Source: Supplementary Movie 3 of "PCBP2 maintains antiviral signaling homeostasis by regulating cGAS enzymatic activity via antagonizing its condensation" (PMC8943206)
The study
The authors study cGAS, an enzyme that senses DNA in the cytosol and makes the messenger cGAMP in antiviral signalling. cGAS can form liquid droplets with DNA. They test what PCBP2, a protein that binds cGAS, does in this pathway, in cells and with purified proteins.

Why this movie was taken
It is the control in a set of three cell-free phase separation assays. There are no cells: recombinant proteins purified from E. coli are mixed in a glass-bottom dish at room temperature. Here 5 µM GFP-cGAS is mixed with 2 µM mCherry alone and 2.5 µM HSV120, an unlabelled 120-base DNA. The companion movies use mCherry-PCBP2, full length or lacking its KH3 domain. Confocal imaging. Top left: mCherry (red). Top right: GFP-cGAS (green), which marks the cGAS-DNA droplets. Bottom left: merge. Bottom right: empty. Recording began immediately after mixing, with about 5 s intervals; the printed clock (min:s) runs from 0:00 to 5:26. Scale bar 10 µm.

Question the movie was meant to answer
With mCherry alone present, how do the cGAS-DNA droplets look and behave over time, and where is the mCherry relative to them?

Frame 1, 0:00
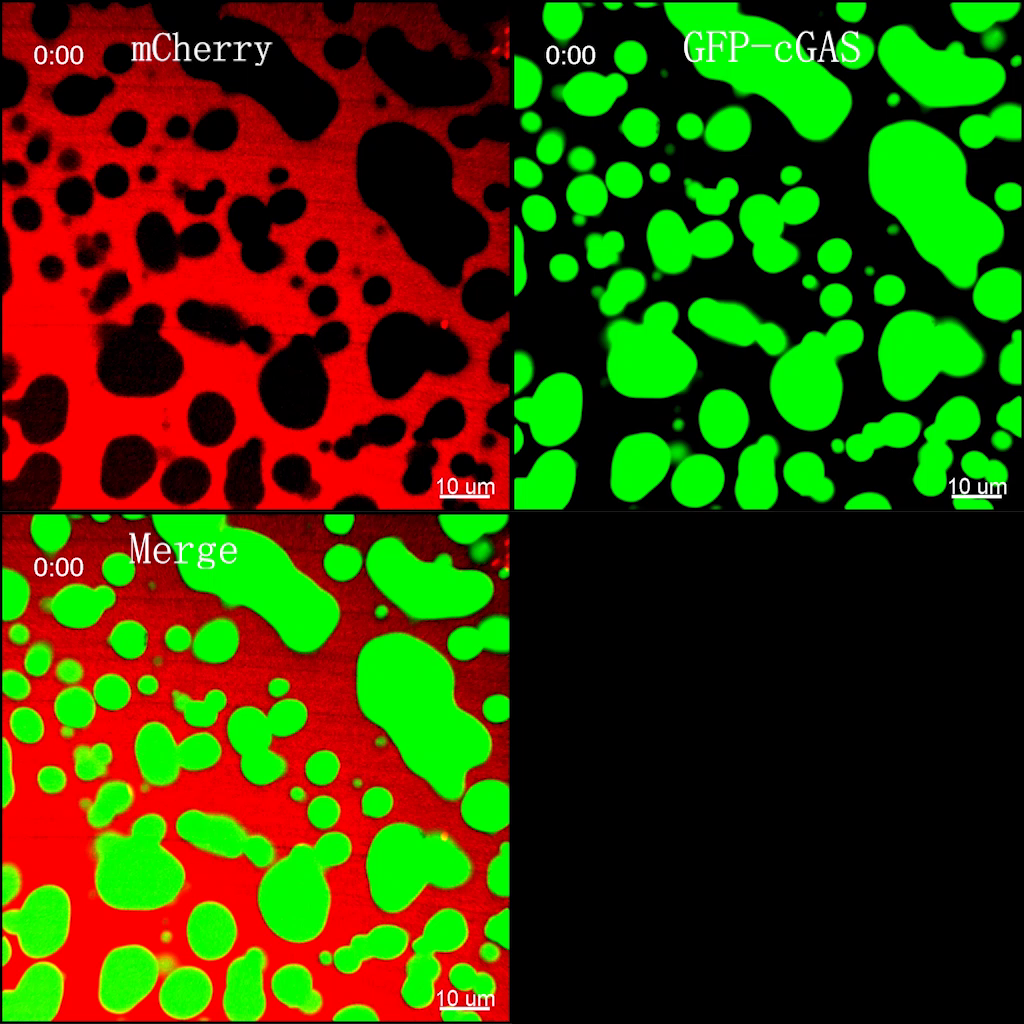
GFP-cGAS and the 120-base DNA have already condensed into a dense liquid phase, while mCherry stays in the dilute solution around it. In cells, cGAS detects cytosolic DNA through positively charged surfaces and a disordered N-terminus. Each protein can contact more than one DNA and each DNA several proteins, so the two form a network that separates from solution, and DNA-bound cGAS makes cGAMP (PMC9417938). Here only the condensation is visible, not the enzyme activity. mCherry alone tests whether the tag has any affinity for the droplets, the baseline for judging mCherry-PCBP2.

Condensation and early fusion must have been fast, because the first frame already holds bodies from about 1 µm across to about 40 µm long. Smooth outlines, rounded small droplets and peanut-shaped or lobed pairs suggest liquid droplets caught partway through coalescence, although one frame cannot show whether they are relaxing. The mCherry forms sharp dark voids matching the cGAS droplets, with no enriched rim in its own channel, so it appears excluded from the dense phase. The faint signal in some droplets where surrounding mCherry is brightest could be out-of-focus light or slight entry. The mCherry gradient across the solution probably reflects incomplete mixing or uneven illumination. GFP looks saturated, so its brightness cannot report cGAS concentration.

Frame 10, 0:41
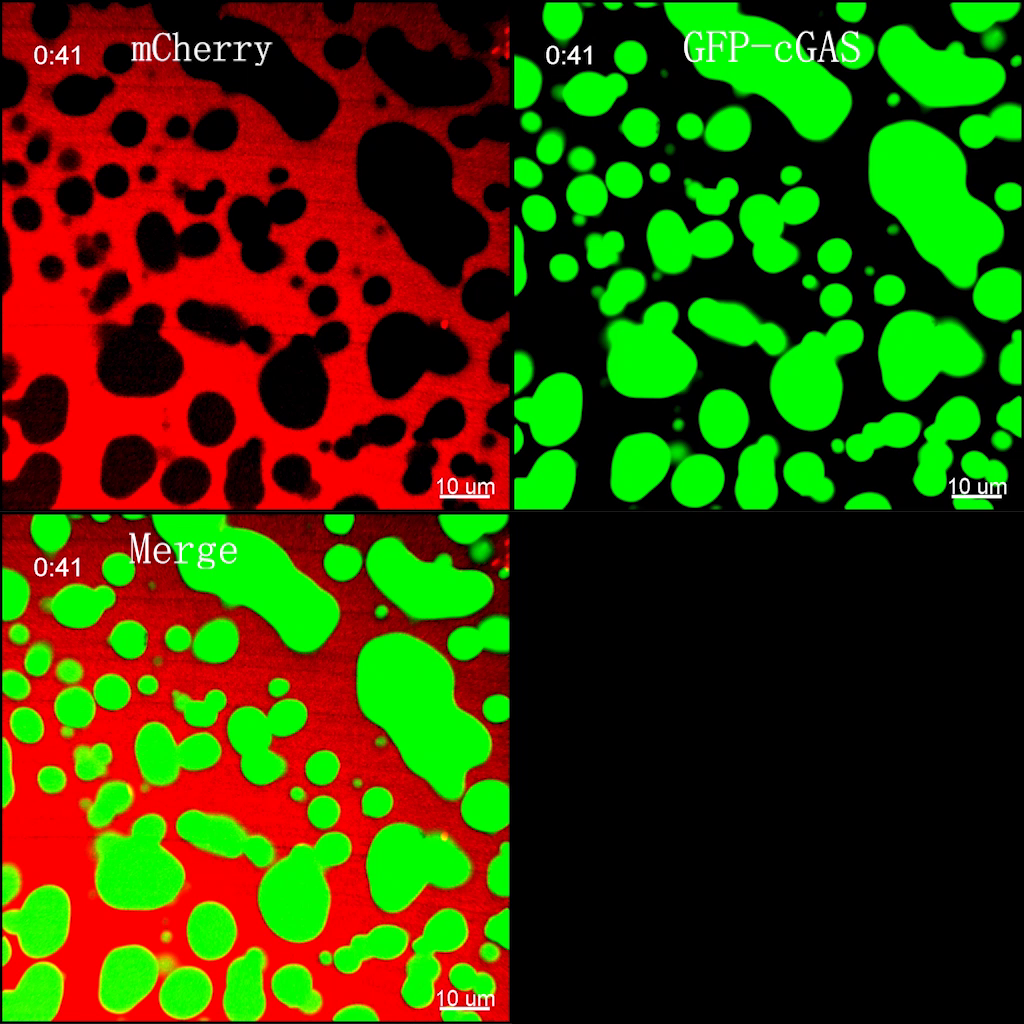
The cGAS-DNA droplets cannot be followed over these 41 s, because the picture is the one from 0:00 again: even the random grain of the mCherry solution repeats. Unchanged necks, sizes and positions therefore say nothing about whether the dense phase is flowing, stalled or stuck to the glass, and the reading of liquid droplets caught partway through coalescence is neither weakened nor strengthened.

Other work favours a liquid at this age. Mixed with 100-bp DNA, cGAS forms micrometre-sized droplets within two minutes and small ones fuse; bleached droplets recover well 30 minutes after mixing and become gel-like only over hours (PMC9417938). Whether these droplets behave the same way needs a newly acquired picture.

The mCherry is again seen outside the droplets, but this is the first observation repeated. It cannot show that exclusion is stable, nor whether the mCherry gradient is being flattened by diffusion.

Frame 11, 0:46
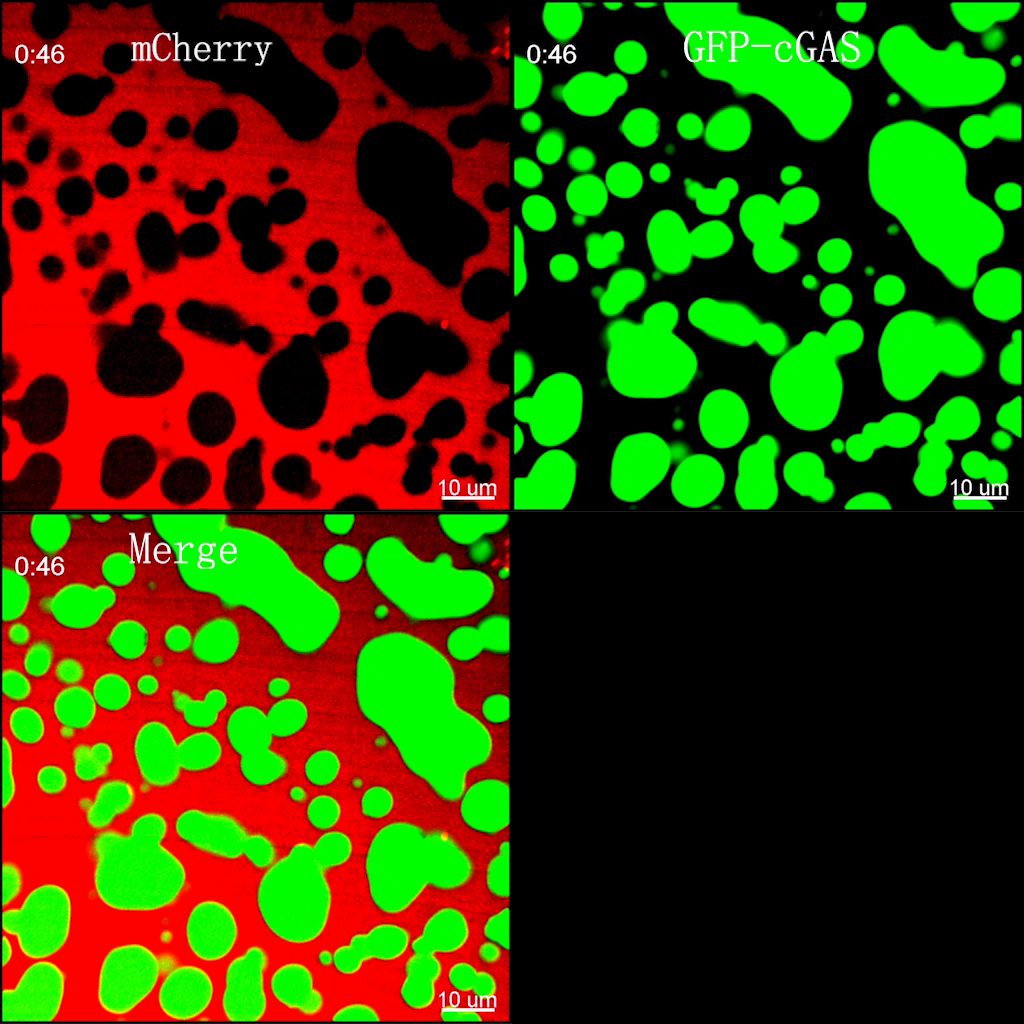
The cGAS-DNA droplets give no new information over these 5 s, because the picture from 0:00 is still being shown, with the same grain in the mCherry solution. The lack of new droplets between the existing ones therefore does not show that condensation is over, or that cGAS and DNA have reached balance between the dense and dilute phases.

The interval also cannot tell a flowing interior from a viscous or gel-like one, nor from pinning to the glass. Molecules could be exchanging across the droplet surfaces and droplets could be arriving unseen. Further coarsening would need droplets to meet, or material to pass slowly from small droplets to large ones through the solution; either could be happening without showing in a repeated image. mCherry remains outside the dense phase in this same single observation.

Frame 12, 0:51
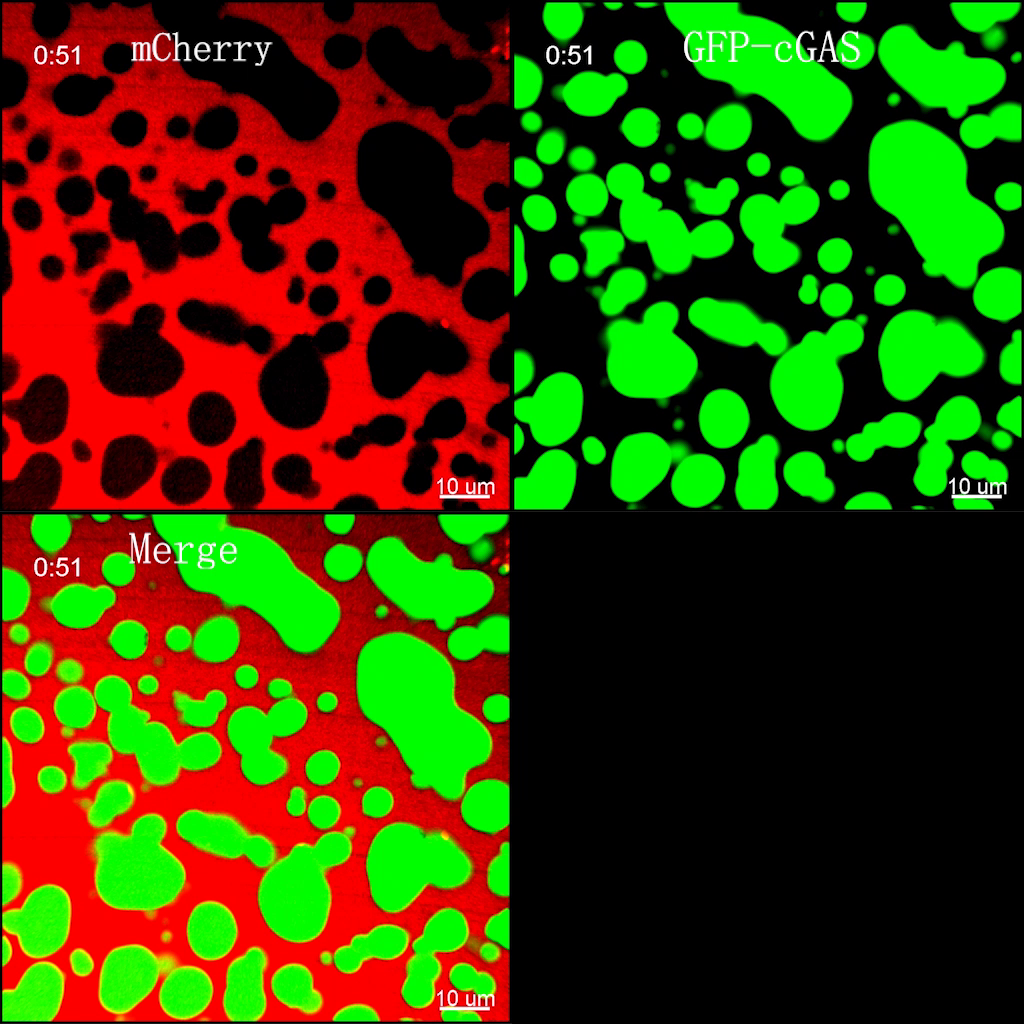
New cGAS-DNA droplets have probably settled onto the layer from the solution above and begun to fuse with it. Isolated droplets about 4 to 5 µm across now occupy previously empty gaps, and an irregular body about 8 µm across lands between a round droplet and a two-lobed pair, linking them into a chain. Smaller lobes appear on existing bodies, including the largest one's lower edge. They seem to arrive at once only because the earlier picture was being repeated; they could have come at any time since 0:00. Lone older droplets barely change in size, which argues against a focus shift or sudden local condensation.

The joined bodies are not frozen. The round droplet moves about 0.5 µm toward the newcomer, with which it shares a neck about 4.5 µm wide. A small droplet gains a bridge about 1.5 µm wide to the upper lobe of the three-lobed body, whose own upper neck widens from about 4.0 to 4.5 µm. This fits slow liquid coalescence, although saturated GFP cannot show whether contents mix.

Where newcomers land in focus, mCherry falls to about a fifth of its former brightness, so they exclude the tag too. The solution around them looks about 9% brighter where it is not saturated, for a reason the movie does not show.

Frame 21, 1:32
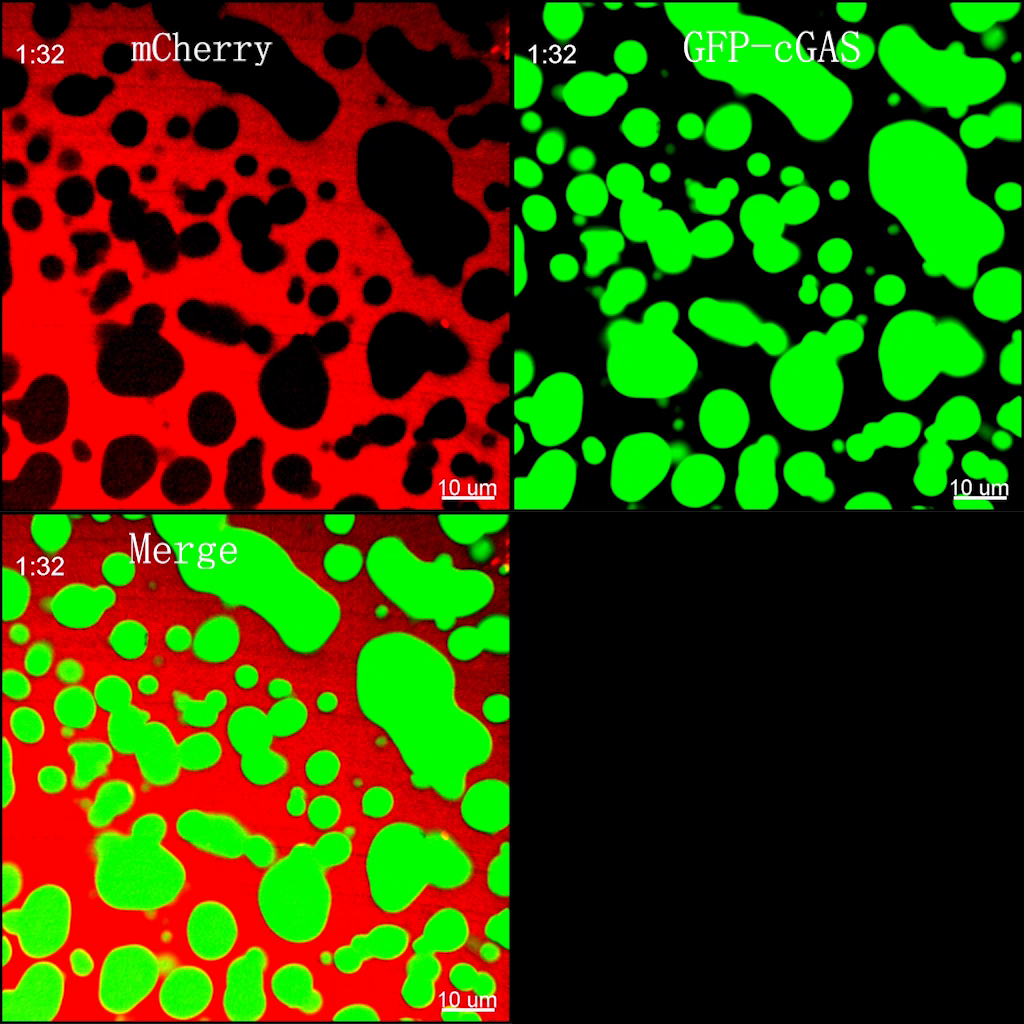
The cGAS-DNA droplets cannot be followed over these 41 s, because the 0:51 picture is repeated with the same grain in the mCherry solution. The newly joined lobes keep their necks and even droplets about 1 µm across stay put, although free ones should diffuse several micrometres in this time. With a held image, neither fact is evidence for a gel-like interior or for attachment to the glass.

The absence of further arrivals likewise does not show that supply has stopped. The group seen at 0:51 could have landed gradually since 0:00, so it need not have been a burst or a pulse of flow. The next new picture should show whether droplets keep arriving and whether the recent necks have widened.

mCherry remains outside old and new bodies alike, but this repeats the 0:51 observation and cannot exclude gradual uptake.

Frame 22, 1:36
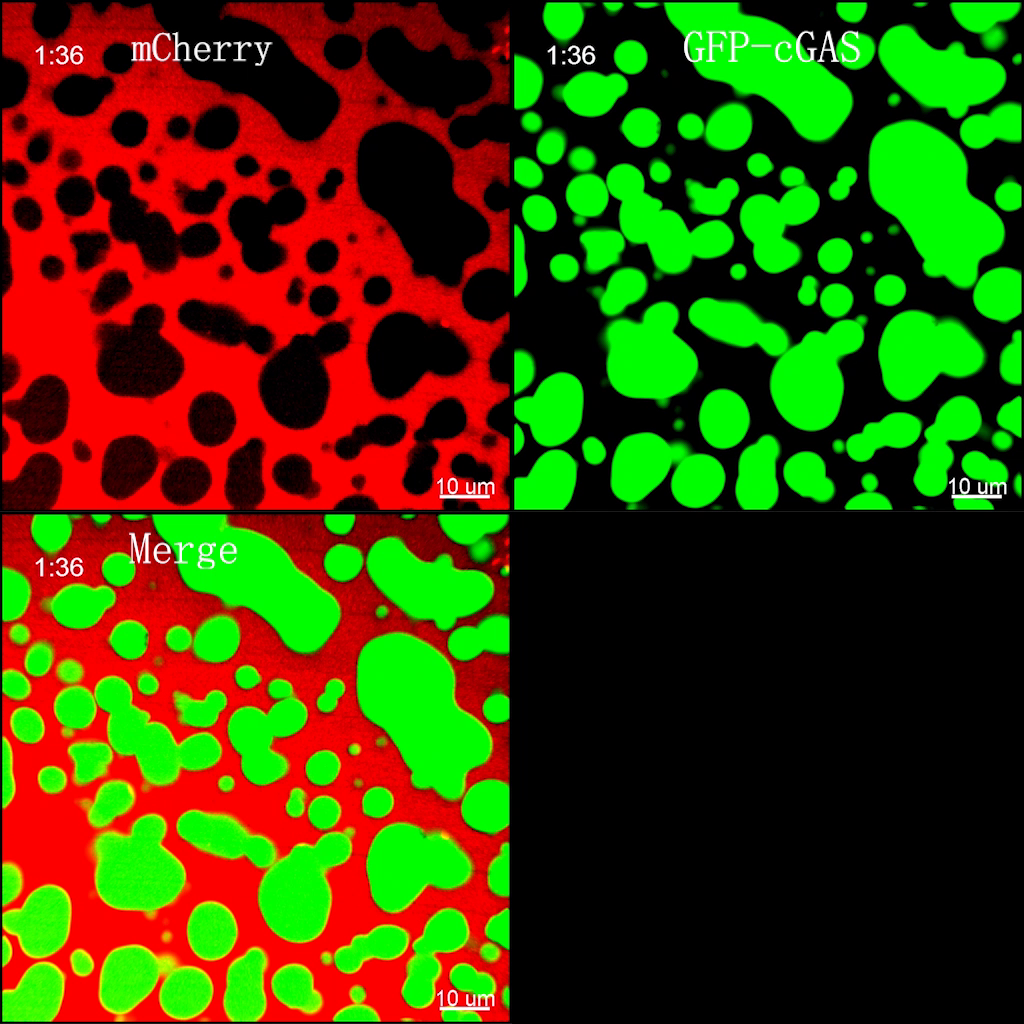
More cGAS-DNA droplets have reached the layer, and earlier contacts have widened. Droplets roughly 2 to 4 µm across appear in several separate gaps, and one joins an isolated round droplet to make a two-lobed pair. Most lone older droplets keep their size and position, which argues against a focus step or sudden local condensation, so settling from the solution above is the better explanation. Because the picture was held after 0:51, these droplets could have arrived at any time in about 45 s. The newcomers are smaller than most at 0:51, as expected if larger, faster-sinking droplets arrive first, though two groups are too few to show a trend.

The new pair already has a neck about 2.9 µm wide between lobes of 3.8 µm. Among older contacts, the bridge between the small droplet and the three-lobed body grows from about 1.5 to 2.2 µm, and the body's upper neck from about 4.5 to 4.8 µm. Slow flow within a viscous dense phase would do this.

The newcomers leave matching voids in mCherry. The surrounding mCherry looks about 9% brighter than at 0:51, and the faint signal inside droplets on the brighter side rises too; slight entry or more stray light could both explain that.

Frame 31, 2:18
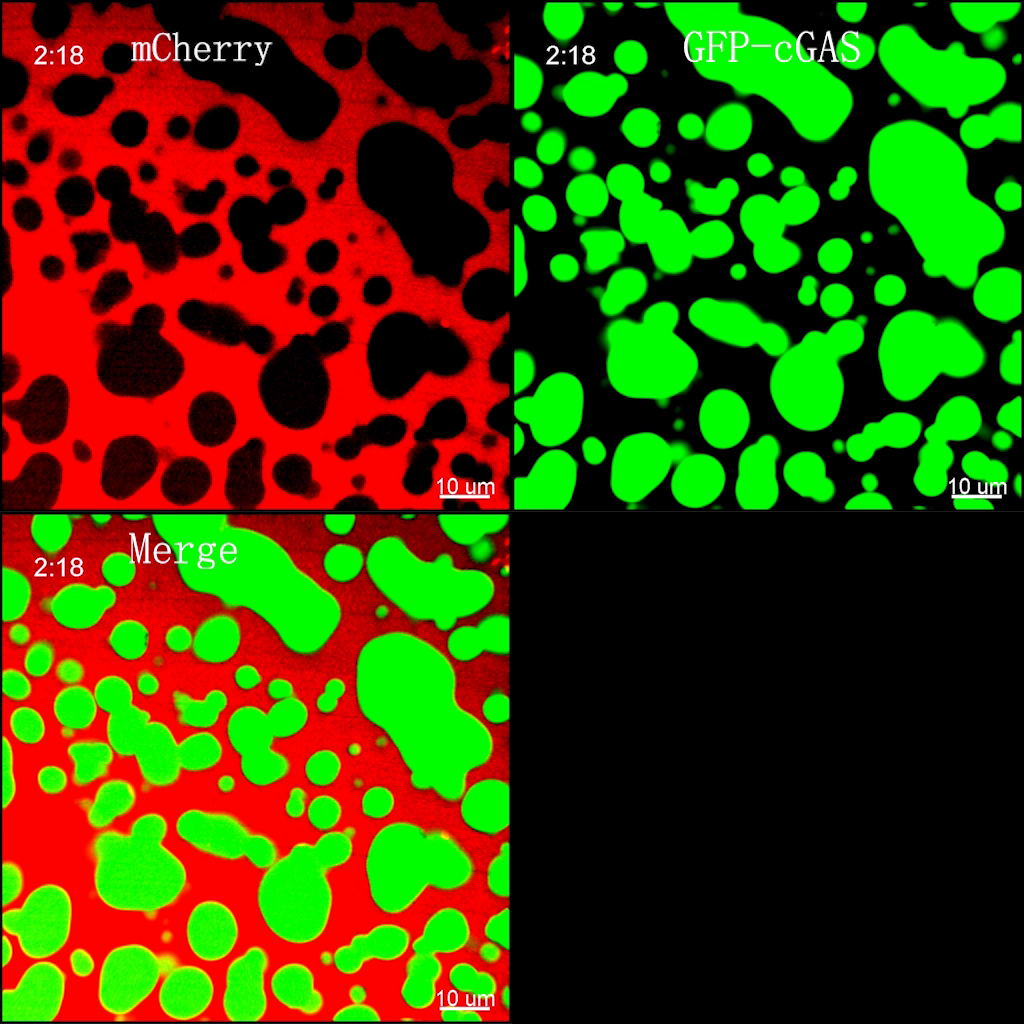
The cGAS-DNA droplets give no new information over these 42 s, because the 1:36 picture is repeated with the same grain in the mCherry solution. The two-lobed pair formed by 1:36 keeps its neck only in the sense that it has not been imaged again, so no relaxation time can be drawn from the wait.

New pictures at 0:51 and 1:36, with repeats between them, suggest that this recording updates only about every 45 s. That removes the need for a shared trigger such as a pulse of flow: droplets that settle scattered in time would still appear in groups. It also means that the small droplets next to large bodies cannot be judged for slow loss of material here. The next update should come near 2:22.

mCherry is seen outside the droplets, but this is the 1:36 observation again and says nothing new about build-up inside them or at their edges.

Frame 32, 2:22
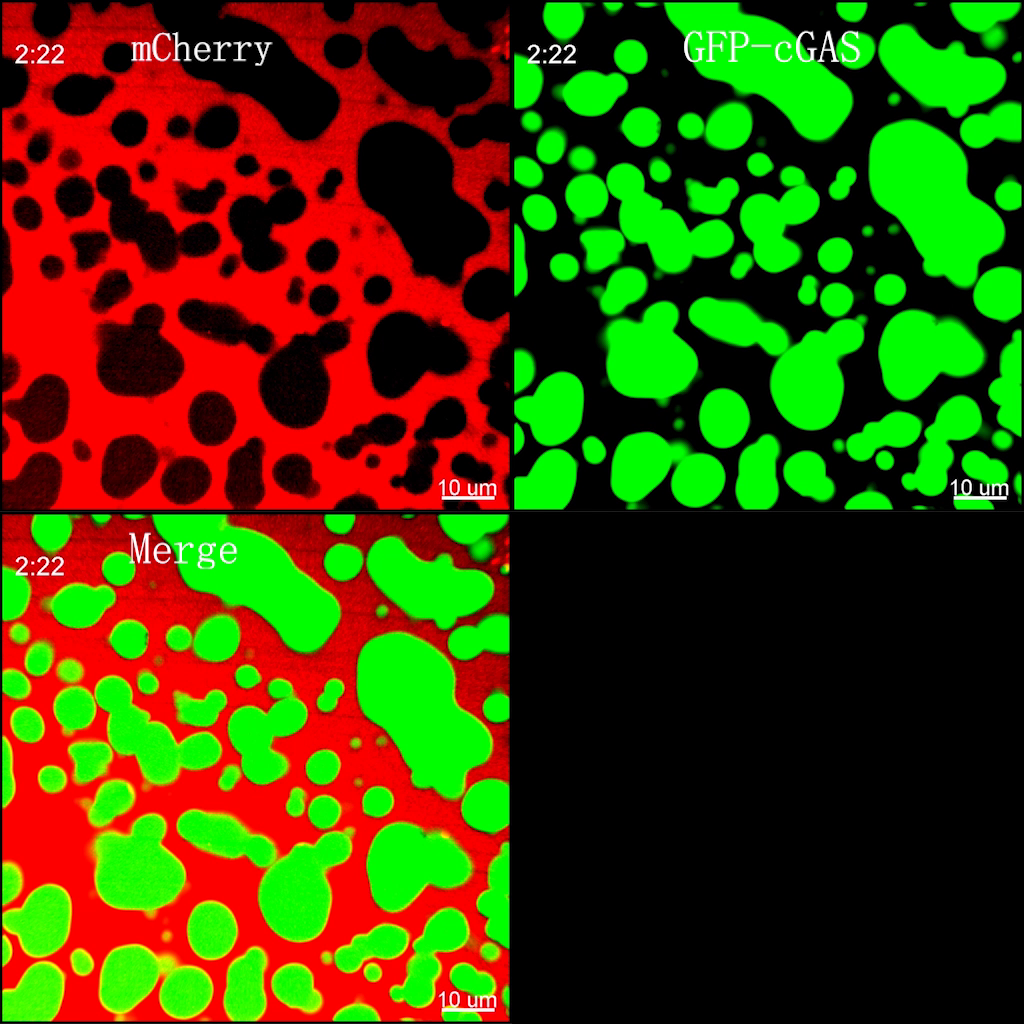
A third group of cGAS-DNA droplets joins the layer. An isolated droplet below the three-lobed body gains a second lobe, a chain near the scale bar gains a side lobe, and a newcomer about 6 µm across bridges two separate bodies at the field's edge. A small droplet near the chain vanishes while a similar one appears about 5 µm away, so it probably moved, although merging plus a new arrival is possible. Another, about 2 µm across, shifts by about 1.7 µm in its gap. Some small droplets are therefore probably not fixed to the glass, although others stay in place.

The additions at 0:51, 1:36 and 2:22 are about 46 s apart, too regular for random settling. The movie probably refreshes its image only about that often, so continuous settling fits, and the shifts could be simple diffusion.

Contacts continue to relax slowly: the bridge between the small droplet and the three-lobed body widens from about 2.2 to 2.7 µm, while most other necks change by 0.2 µm or less. Newcomers also exclude mCherry. The mCherry signal rises again, both in the unsaturated solution and faintly inside droplets on the brighter side, so it has not settled to a steady level.

